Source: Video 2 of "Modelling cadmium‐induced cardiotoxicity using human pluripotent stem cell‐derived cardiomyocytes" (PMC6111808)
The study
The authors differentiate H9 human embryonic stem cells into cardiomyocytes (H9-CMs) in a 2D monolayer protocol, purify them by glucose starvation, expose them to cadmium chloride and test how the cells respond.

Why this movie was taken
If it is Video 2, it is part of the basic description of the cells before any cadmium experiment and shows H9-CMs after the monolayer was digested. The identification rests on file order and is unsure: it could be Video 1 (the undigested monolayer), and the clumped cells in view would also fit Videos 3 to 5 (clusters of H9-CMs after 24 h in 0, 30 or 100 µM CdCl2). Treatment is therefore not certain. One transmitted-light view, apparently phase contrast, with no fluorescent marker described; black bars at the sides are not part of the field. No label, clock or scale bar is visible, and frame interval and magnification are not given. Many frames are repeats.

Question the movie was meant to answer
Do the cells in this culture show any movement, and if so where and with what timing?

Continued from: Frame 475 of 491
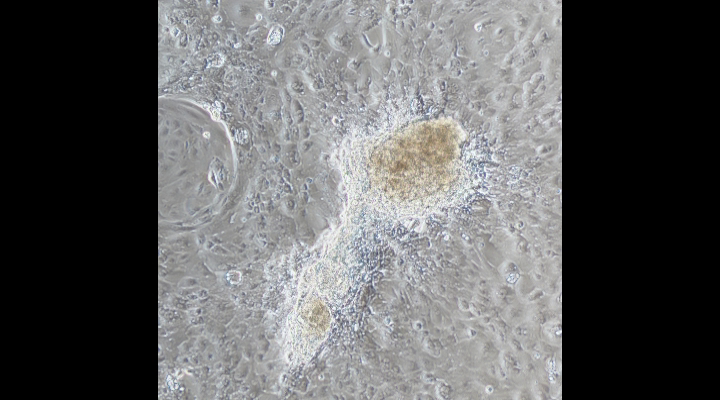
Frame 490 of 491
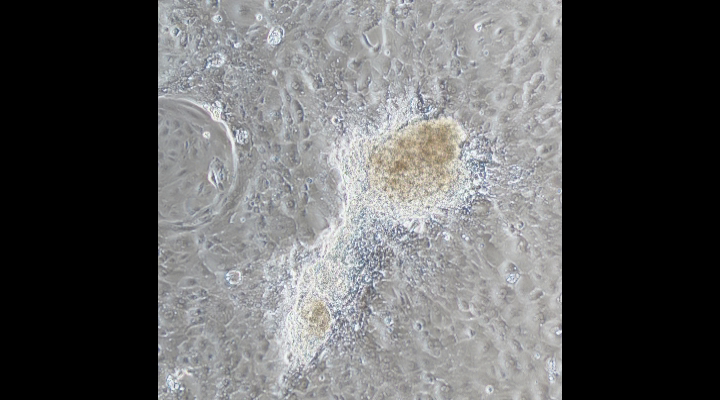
The culture relaxes from its seventh beat and is almost back at rest when the movie ends. The bridge returns to its resting place in the first step, and the fringe of the large mound nearest the flat cells swings out past rest and settles. The dark-rimmed outlines in the bridge return with its cells, so the apparent sharpening is recoil.

The curved rim and the sheet beside it trail as always, still close to full displacement when the bridge has recovered and with about a tenth left at the end. The distant flat cells lose contrast in step with the release of tension. The recovery therefore has the same sequence as in the six earlier beats.

Seven contractions with complete or nearly complete returns establish that this tissue beats. What they do not show is which cells fire first, how strong the contraction is in units of force, or how fast it is in real time. Nothing in the sequence resembles slowing, failure or irregularity, so no toxic effect is visible.

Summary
The culture is beating heart muscle joined to a flat supporting sheet. A large mound and a smaller one, linked by a bridge of crowded cells, contract and relax together seven times. Contractions rise by half near frames 27, 100, 173, 246, 319, 392 and 459, about 72 frames apart, and last about 26 frames. In each one, fringe cells on opposite sides of the large mound move toward its core, the bridge and the smaller mound's tip shift toward the large mound, and nearby flat cells are pulled in. Movement is small, about 1% of the core's width, and the tissue returns to its resting place each time (for example frames 64–95 and 423–454).

The probable mechanism is spontaneous action potentials that release calcium, crossbridges that shorten the myocytes, gap junctions and direct pull that join neighbours, then calcium removal and elastic recoil. The images report only the movement.

Each beat follows the same order. The smaller mound's outer flank and its neighbours move first, the bridge shortens late, and the curved rim with the sheet beside it relaxes last. The fringe nearest the flat cells overshoots as it recoils.

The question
The cells move, in both mounds, the bridge, the fringes and much of the surrounding sheet, and most strongly at the large mound's fringe, the bridge and the flat cells beyond the mound. The thin cells inside the curved rim do not move, and cells in the far corners move very little. Timing is regular, with contraction in roughly a third of each cycle and rest in the remainder. Opposite directions on opposite sides, decline with distance and full return rule out a video refresh or focus change as the main cause. A rate in beats per minute cannot be given because the frame interval is unknown, and new images arrive only about every five frames, so the order within a beat is coarse. The tissue layout fits an undigested monolayer, and the paper's other movies show dispersed cells on a bare surface, so this is most likely Video 1, made before any cadmium. Nothing here suggests a cadmium effect.

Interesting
1. The smaller mound's outer side moves earliest and the bridge late, so the beat may start there and reach the bridge as a balance of opposing pulls. The order of movement is clear; the order of excitation is a guess, since in other cardiomyocyte sheets contraction can start at several sites (PMC7511828). Voltage or calcium imaging, and cutting the bridge, would test it.

2. The segment of curved rim facing the large mound moves away from it during contraction and relaxes last, while cells on the other side of that rim cluster move the opposite way. A second, separately timed contractile patch may sit there. Confidence is moderate. Calcium imaging and cardiac troponin T staining would test it. The still cells inside the rim also suit a fluid-filled dome, which z-stacks, ZO-1 staining and ouabain would test.

3. The flat sheet is pulled by the mounds and probably loads them. How much of it is non-myocyte is uncertain: movement does not distinguish passive from active cells, and cardiac fibroblasts can couple to cardiomyocytes through connexin 43 (PMC7284308). Troponin T and vimentin staining with traction force microscopy, before and after a gap-junction blocker, would separate these roles.

